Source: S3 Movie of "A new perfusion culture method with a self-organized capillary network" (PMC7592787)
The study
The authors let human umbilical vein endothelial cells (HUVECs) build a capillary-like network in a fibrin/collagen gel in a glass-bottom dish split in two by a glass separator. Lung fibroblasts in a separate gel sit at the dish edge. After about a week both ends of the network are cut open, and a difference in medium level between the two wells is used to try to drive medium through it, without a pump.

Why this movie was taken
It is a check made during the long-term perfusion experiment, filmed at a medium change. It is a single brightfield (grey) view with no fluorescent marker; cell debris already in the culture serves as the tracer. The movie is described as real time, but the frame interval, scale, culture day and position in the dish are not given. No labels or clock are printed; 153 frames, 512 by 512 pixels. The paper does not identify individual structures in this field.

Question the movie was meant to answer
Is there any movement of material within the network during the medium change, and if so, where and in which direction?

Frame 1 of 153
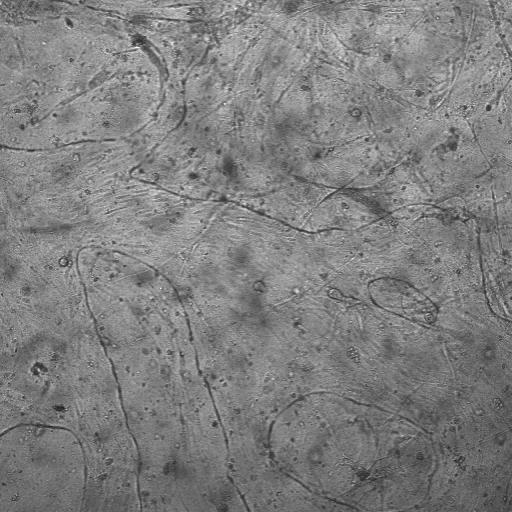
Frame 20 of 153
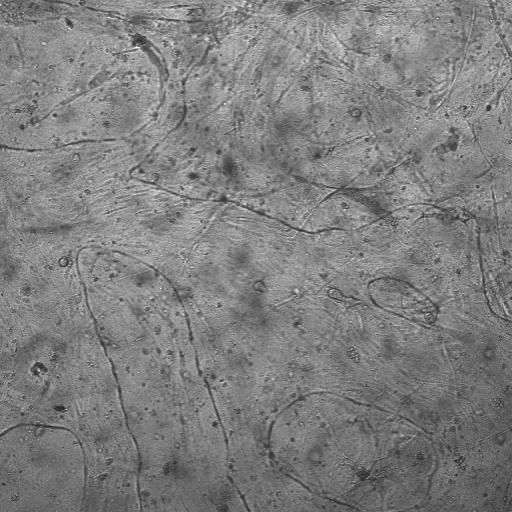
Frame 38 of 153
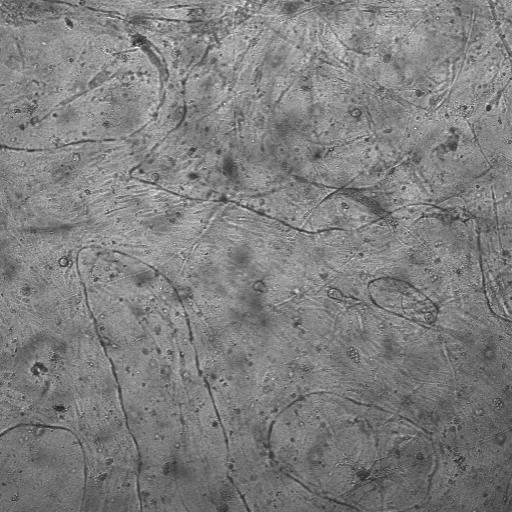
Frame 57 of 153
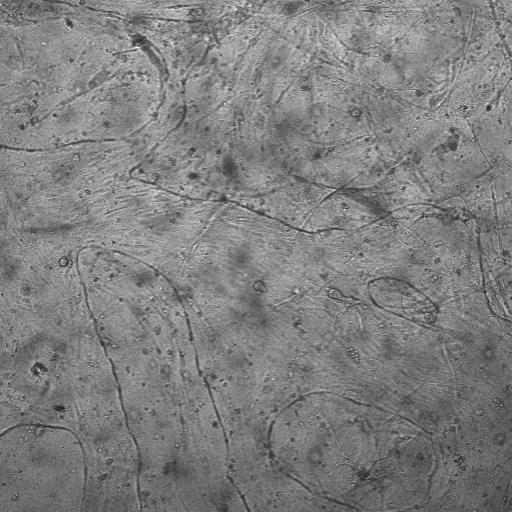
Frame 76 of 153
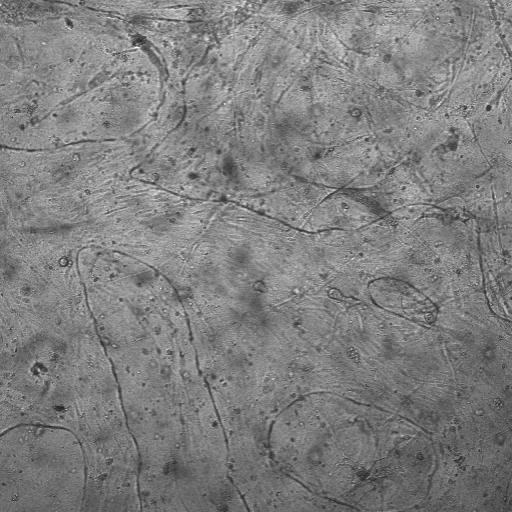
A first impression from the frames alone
The endothelial border along the perfused channel is smooth, while the borders of the apparently unperfused side gap are beaded. The arch's far limb, beside the channel that carries tracers, is a thin, smooth, continuous line. Its near limb and the facing left rim of the large ring border the gap that no tracer was seen to enter. These look knobbly, with dark granules along them. Laminar shear is known to promote endothelial quiescence and survival, and low-flow segments are known to regress in vivo. One guess is that wall quality here follows local flow. Alternatively, debris may simply settle where flow is weak, or the two borders may lie at different focal heights. This single field shows only the association.

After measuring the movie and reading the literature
Patchy capillary walls do not map onto flow
In a lab-grown capillary network, the two walls of a side gap that no debris was seen to enter look slightly patchier than six walls of flowing channels, but the patchiest wall of all lies beside moving debris, so this one field does not show that flow makes walls smooth.

What cannot be tested here comes first: local shear, focus, cell death and later fate are not in this movie, and none of the four other movies opened has a paired stagnant gap. The test that could be run on the proposed cause came out against it.

Debris runs through a wide lumen between gel pillars, from right to left, in a field stable to 0.05 px. Some tracers turn down beside the arch's left limb. Three others pass over the ring, dip towards the gap and leave again; 0 of 3 enter. The detector works in the gap for most real tracer brightnesses: injected spots of amplitude 15 were found in 27 of 27 cases and of amplitude 8 in 19 of 27. Three tracers are too few to prove a lack of throughflow.

The walls were traced and straightened. The description is only partly right. The left limb carries lumps too, beads per length are 3.6 and 6.3 on the gap walls against 5.7 to 7.0 on perfused walls, flanking granules are equal, and the gap has fewer granules per area than the left flow channel. Yet one aspect holds: both gap walls vary more in darkness than all six other perfused walls (1 of 28 pairings), and this remains when the worst 28% of every wall is dropped. That result rejects my first idea of a single clump per wall. Window tests were weaker (p=0.22 and 0.05) and have limited power.

The cause fails on a ninth wall. The upper right limb, at the gap's mouth, lies near tracers that pass it, and it is the patchiest of all (0.126 against 0.103 and 0.107 for the gap walls). Counted as perfused, it removes the separation (9 of 36 and 7 of 36). Patchiness therefore follows a neighbourhood of the field, not the presence of flow. Low shear at that wall could rescue the idea but was not measured.

If true, the biology would be ordinary. The source paper reports that perfused vessels persist while non-flow vessels fragment into debris-filled cysts with dying cells and empty collagen sleeves. A later HUVEC study links pruning to flow, and retinal low-shear regression is mostly without apoptosis, so patchiness alone would not indicate death.

I judge local variation of debris, cells or optics most likely (about 60%), with early flow-dependent deterioration possible (about 20%). The claim covers nine wall stretches in one field only.

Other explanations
1. Weak flow is degrading the gap walls (rounding, apoptosis, early regression). For: 2 of 2 gap walls rank above 6 of 6 perfused walls with the mouth wall excluded (1/28); the paper reports TUNEL-positive cells, cysts and empty collagen IV sleeves in non-flow regions. Against: the patchiest wall is at the mouth beside moving tracers; beads not enriched; no death marker, one time point. It survives only if shear is also low at the mouth wall, where it was not measured. About 0.2.
2. Focus or tilt. For: no z-stack. Against: profile sharpness is similar (left limb 0.43, lower right limb 0.44, ring left 0.39), so gross defocus does not separate the limbs; fine height differences untested. About 0.15.
3. Gap recess that is not a vessel branch at all; its lower end leaves the frame. Untested; about 0.05 as driver.
Separately, the flow label may be wrong: only 3 tracers passed the mouth and fluid can move without debris; about 0.3, not exclusive with the above.

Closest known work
Nearest: PMC7592787 (source, passages and figures opened), same culture: perfused walls persist, non-flow vessels become debris-filled cysts with dying cells; it compares regions over weeks, not adjacent walls. PMC11767722 (passages opened): HUVEC lumens in fibrin-collagen, brightfield, low-flow bridging segments pruned; measures network shape, no wall granularity in the passages read. PMC4401640 (passages opened): low-shear segments regress in mouse retina and zebrafish, mostly by cell migration, only 4.82% of regression profiles with apoptosis; in vivo, and against reading beading as death. PMC4374420 (abstract only): shear reduces endothelial apoptosis. Left as new: only a small darkness-variation excess on 2 gap walls, which does not follow flow once the mouth wall is counted.

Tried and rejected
A first wall tracing left the wall at the arch shoulder and ring top and was redone. Drift of texture between first and last 30 frames was at most 0.02 px: no creep in the gap. Beads, flanking granules and granule density failed to separate the groups. Sharpness showed no gross focus difference between the limbs. Removing only the gap clumps was biased and was replaced by trimming every wall equally, which went against my clump explanation. Several measures were tried without correction for multiple testing.

